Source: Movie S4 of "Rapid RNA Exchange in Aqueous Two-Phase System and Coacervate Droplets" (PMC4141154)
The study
The authors test membrane-free droplets as models of early protocells. They use fluorescence recovery after photobleaching (FRAP) to study how RNA oligonucleotides behave in aqueous two-phase droplets and in coacervate droplets, with fatty acid vesicles for comparison. The system is cell-free.

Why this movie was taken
It is the representative FRAP recording for the coacervate system, 30 mM ATP with 2% w/v poly-L-lysine (4-15 kDa) in 100 mM Tris pH 8, at room temperature, with an oxygen-scavenging mix to limit photobleaching. Green is a 15-nucleotide RNA labelled with 6-FAM (5 µM), which is enriched in the droplets. A small region holding one whole droplet was bleached with a 488 nm laser. The paper gives the droplet as 7.5 µm across; by size it is probably the one near the frame centre. Single-panel confocal images, printed clock 0 to 310 s, 32 frames, so about 10 s apart. It is unsure whether the 0 s frame is before or after the bleach. Scale bar 10 µm.

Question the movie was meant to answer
Does the fluorescence of the bleached droplet change over time, and if so how fast, compared with unbleached droplets in the same frame?

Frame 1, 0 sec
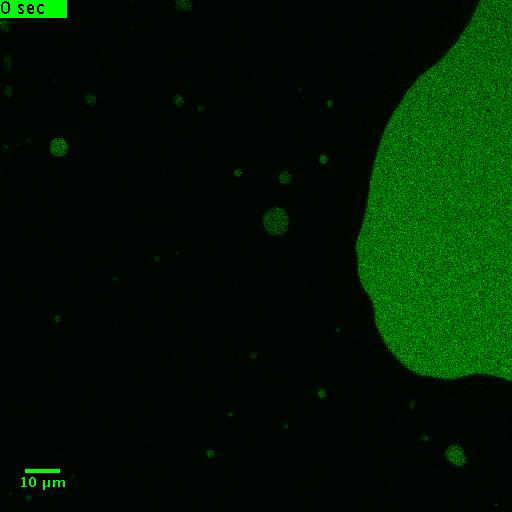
Poly-L-lysine, a polycation, and ATP, a multivalent anion, have condensed here into coacervate droplets, a dense liquid phase held together mainly by charge pairing and surrounded by a dilute phase, with no membrane between them. The 6-FAM-labelled RNA 15-mer is itself a polyanion, so it probably partitions inside by pairing with lysine side chains. The frame shows this enrichment, with RNA signal filling droplets of all sizes while the surrounding solution is nearly dark. The very large, smoothly lobed body is probably coacervate that has coalesced and spread on the glass, and its even signal indicates RNA distributed throughout.

Enrichment need not mean retention: at equilibrium, RNA can still leave and enter continuously. Bleaching a whole droplet tests this, because mixing inside it cannot restore the signal; unbleached RNA must arrive from outside, through the sparse dilute phase. Fast recovery would mean that such a protocell could not keep its own RNA for long.

The central droplet, about 7.5 µm across by the scale bar, matches the reported target. It is evenly labelled but dimmer than the large body and than a smaller droplet to its left. That fits a bleach already delivered, perhaps incomplete or partly recovered, but focal height could also contribute, so this frame alone cannot settle it.

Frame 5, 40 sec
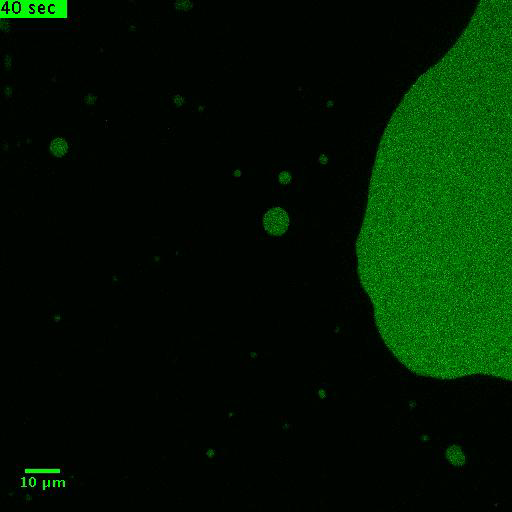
The central droplet is regaining RNA signal, most likely because bleached 15-mers are leaving and fluorescent ones are entering through the dilute phase. It brightens stepwise over these 40 s with no dark frame in between, so the 0 s frame was taken after the bleach. The droplet keeps its size and position, and the large body and the droplet far to its left do not brighten, which argues against fusion, focus drift or a change in illumination.

The signal rises evenly, with no lasting bright rim, so RNA probably mixes inside faster than it arrives; release, entry or transport through the dilute phase would then set the pace. Some refilling from incompletely bleached parts of the same droplet above or below the focal plane remains possible.

The small droplet next to the target also brightens, perhaps because stray bleaching light hit it too. The large body probably supplies RNA, with too much in reserve to dim noticeably.

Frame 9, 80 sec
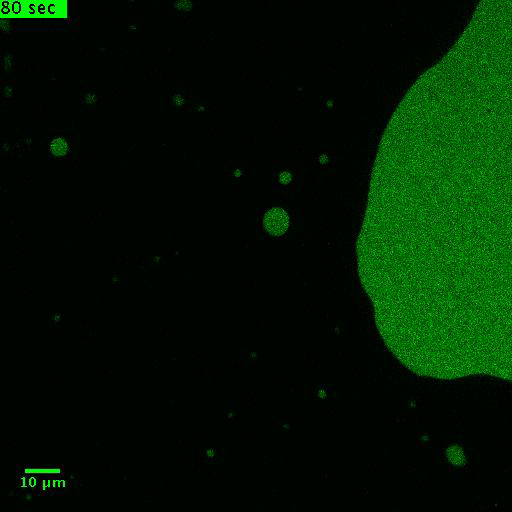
RNA exchange in the central droplet has probably moved into its slow late phase. Its signal rises only slightly over these 40 s, close to frame-to-frame noise, after the clearer gain before 40 s. It now looks much like the unbleached droplet far to the left. Slowing is expected if bleached and fluorescent 15-mers swap one for one: as the bleached fraction falls, each departing RNA is more often fluorescent and the net gain shrinks, although traffic continues. A fraction of RNA bound too tightly to exchange could also flatten the curve, and without a pre-bleach frame this movie cannot exclude that.

The droplets neither fuse nor visibly change size, and the large body keeps its outline and brightness. RNA therefore turns over within tens of seconds to about a minute while the coacervate compartments persist, so a stable droplet need not hold on to its own RNA.

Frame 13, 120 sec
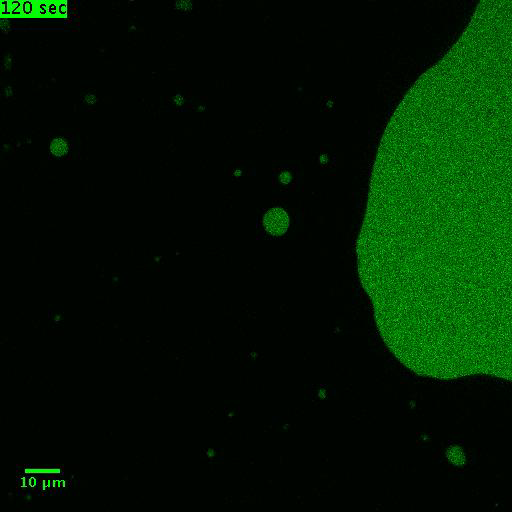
The RNA in the central droplet is close to a steady state. Its signal creeps up by a few per cent over these 40 s, but part of this is shared: the large body and the unbleached droplet far to the left also brighten, the body by about 2%. Measured against the body, the bleached droplet gains only a little more, barely above the flicker between neighbouring frames. Such a common rise probably comes from illumination, detection or focus rather than from RNA arriving. Matching its neighbours is expected if the bleached 15-mers have largely been diluted into the much larger RNA pool outside. Once inside and outside carry nearly the same fluorescent fraction, continuing exchange becomes invisible, so a levelled signal does not mean that RNA has stopped moving.

Because the reference bodies do not dim, the levelling is unlikely to be recovery cancelled by bleaching from imaging. The central droplet remains slightly dimmer than the large body, which could reflect a small bleached or slowly exchanging fraction, or simply less coacervate within the optical section.

Droplet positions hold, with no fusion, so the RNA refilling occurred without bulk coacervate merging.

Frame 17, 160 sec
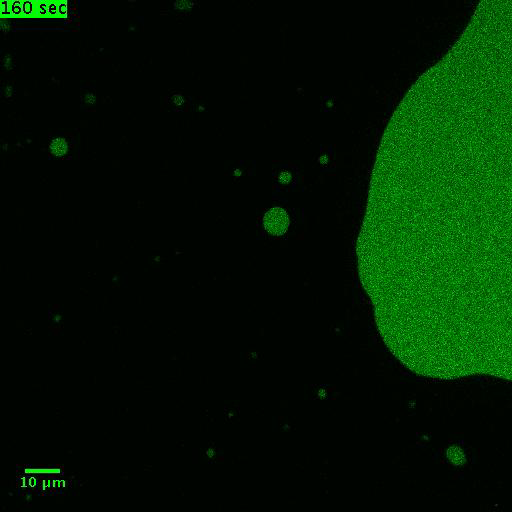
The RNA in the central droplet keeps level with its neighbours, although the images as a whole brighten. The large body gains about 3% over these 40 s, more than its frame-to-frame flicker, and the bleached droplet gains no more than that. The same rise in coacervate that was never bleached means it is not recovery; illumination, detection or focus is the likely cause, though the movie does not identify it. Relative to the body, the plateau leaves less room for an RNA fraction that refills over a minute or two. A small fraction that exchanges far more slowly, or not at all, remains possible, because the droplet is still slightly dimmer than the body and optical sectioning could explain that too.

The coacervate also holds its form. The large body keeps its lobed edge and the oval droplet near it does not round up, although surface tension should smooth a free liquid. Contact with the glass probably pins them, though high viscosity or partial gelling could contribute. An unchanging outline therefore says little about RNA mobility, which the earlier recovery showed to be considerable.

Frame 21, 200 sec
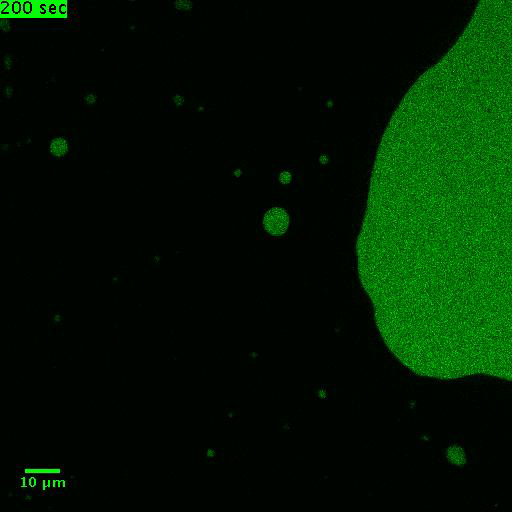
The RNA in the central droplet still follows the unbleached coacervate: the large body brightens by roughly 2% more over these 40 s and the bleached droplet rises by a few per cent alongside it, so there is little or no recovery of its own. The exchange rate must therefore be read from the first minute or so, and this stretch mainly sets the end level relative to the neighbours.

The small droplets persist beside a far larger body, but not all are constant. The oval droplet near the body has slowly lost a little under a tenth of its section area since the start, while the bleached droplet has kept its size. Slow ripening or dissolution could do this, and so could a slight change in the height of the optical section through a sloping droplet. Ripening needs net transfer of poly-L-lysine and ATP from small droplets to large ones, whereas RNA recovery needs only a one-for-one swap of a trace guest. The two can run at very different rates, probably because long polycations with many charge contacts rarely escape into the dilute phase. Neither scaffold component is labelled, so the movie shows only that the compartments outlast the RNA turnover seen earlier.

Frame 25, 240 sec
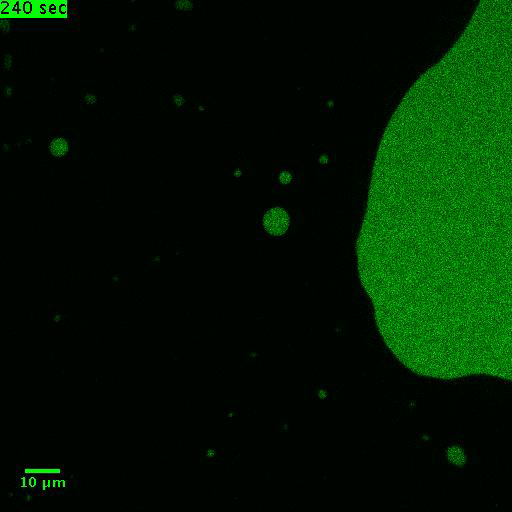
The RNA stays at its plateau and the coacervate does not visibly change: over these 40 s the central droplet, the unbleached droplets and the large body vary only within frame-to-frame flicker. With no slow upward creep, this adds no sign of a second, slower exchanging RNA pool.

The droplets' stillness is informative in itself. A droplet 1-2 µm wide floating freely in water should wander several micrometres in 40 s by Brownian motion, yet even the smallest ones keep their places. They are therefore probably stuck to the glass, perhaps through positively charged poly-L-lysine binding its negative surface, which supports the pinning suggested for the large body's lobed edge. Pinned droplets rarely meet, so the absence of fusion here does not show that they would resist merging in suspension. RNA exchange needs no such contact, because the 15-mers can travel between immobile droplets through the dilute phase.

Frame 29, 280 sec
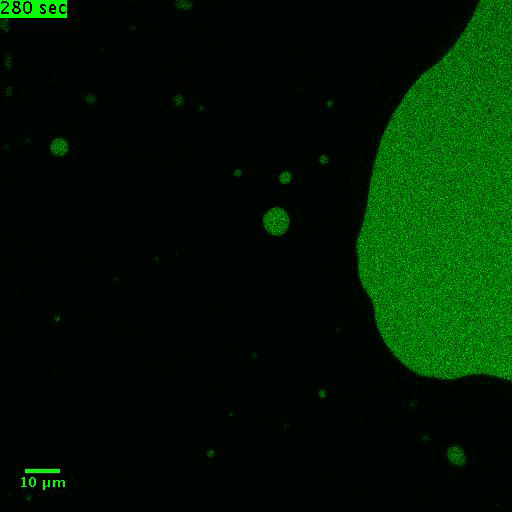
The RNA and the coacervate show no resolvable change over these 40 s. The central droplet keeps its plateau signal, and its variation is no larger than the flicker in the unbleached droplets.

The nearly dark solution between droplets can still carry the exchange seen in the first minute. A 15-mer probably diffuses there at roughly 100 µm² per second, so a droplet of this size would trade its contents in well under a second if RNA were equally concentrated inside and out. Enrichment of several hundredfold would stretch this to tens of seconds, about the pace observed, without any barrier at the surface.

Droplet size helps to separate the possibilities. In theory, recovery time grows with the square of the radius if diffusion limits it, in proportion to the radius if transfer at the surface does, and not at all if release throughout the interior does [PMC13645380]. The small droplet beside the target, about 3.5 µm across against 7.6 µm, serves as an accidental second test: it refilled in the first minute with a time constant near 14 s, against about 22 s. That is faster, but less than the roughly fivefold expected from transport alone, so a surface or release step probably contributes. The hint is weak, with one pair of droplets, 10 s sampling and a neighbour that may receive the target's bleached RNA.

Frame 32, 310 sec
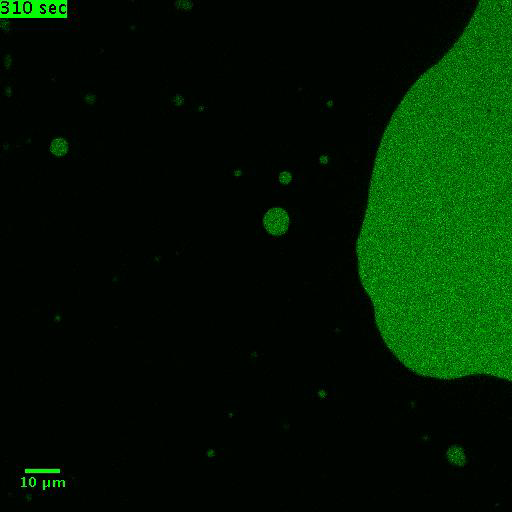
The RNA and the coacervate end the recording on a plateau. The central droplet, the large body and the unbleached droplet far to the left vary only slightly over these 30 s, so the bleached droplet is neither gaining nor losing RNA signal relative to them.

The movie's answer is that a whole bleached droplet recovers most of its visible deficit within about a minute, with a half-time near 15 s relative to the large body. It then stays nearly level with unbleached coacervate for some four minutes, while a shared brightening of about 10% passes over both. The droplet ends at about 0.9 of the large body's signal, and without a pre-bleach frame the immobile fraction can only be estimated loosely.

For a protocell, this probably means that coacervates concentrate short RNA but share it through the surrounding solution, so a useful sequence would soon spread to neighbours rather than stay with the droplet that made it. Only a 15-mer was followed here. In carboxymethyl-dextran/poly-lysine coacervates, a 12-mer refilled whole droplets with a half-time of 22 s and a 39-mer with 189 s, and poly-lysine/ATP droplets showed the same length trend [PMC6128941].

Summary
Poly-L-lysine and ATP form dense, membrane-free coacervate droplets, held together mainly by charge pairing. The 6-FAM RNA 15-mer, a polyanion, concentrates inside, probably by binding lysine side chains, and leaves the surrounding solution nearly dark. At 0 s the central droplet is evenly labelled but only about half as bright as the large coacervate body, consistent with a bleach already delivered. Its RNA signal rises through 40 s and then levels off relative to unbleached coacervate, with only a few per cent more gained later. Between about 80 and 220 s the large body, the far-left droplet and the bleached one also brighten together by about 10%, probably from illumination, detection or focus. Because the whole droplet was targeted, the new signal most likely comes from fluorescent 15-mers that left other coacervate, probably chiefly the large body, and crossed the dilute phase while bleached ones departed. The even rise suggests that RNA mixes inside faster than it arrives. On the plateau, exchange probably continues unseen. No droplet fuses or wanders, and the bleached one keeps its size, so the compartments persist while their RNA turns over, and enrichment does not mean retention.

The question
Yes, the bleached droplet's fluorescence changes. Relative to the large body it recovers most of its visible deficit within about a minute, with a half-time near 15 s (time constant about 22 s). Comparing 0 with 40 s shows the rise, over which the large body and the far-left droplet change by only about 1%, so a change in illumination or focus does not explain it. The later common brightening must be divided out; left in, it roughly doubles the apparent time constant.

The movie answers the direction clearly and the rate fairly well, but not the immobile fraction. It lacks a pre-bleach frame, the delay after the bleach is unknown, and refilling from incompletely bleached RNA above or below the focal plane is not excluded.

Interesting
First, the small droplet beside the target also starts dim and refills, with a time constant near 14 s at about half the target's diameter. Stray bleaching light is likeliest. Capture of bleached RNA released by the target is less likely, because the neighbour brightens at once and the next droplets out do not start dim. Its speed gain is smaller than transport through the dilute phase alone would give (the square of radius, [PMC13645380]), which hints at a surface or release step. I am fairly sure it is faster and unsure why. Bleaching isolated droplets of many sizes, imaged from before the bleach at one-second intervals, would test this.

Second, the large body keeps its lobed edge, an oval droplet stays oval, and even tiny droplets do not wander. Adhesion to glass is fairly likely, and high viscosity or gelling is possible. Passivated glass and droplet-fusion timing would test this.

Third, small droplets persist beside a far larger body, yet the oval one near it slowly loses about a tenth of its section area. This could be slow ripening into the body or a small change in focal height, and I have low confidence in either. Focal stacks over hours, with FRAP of labelled poly-L-lysine and ATP, would show whether scaffold moves more slowly than its RNA guest.

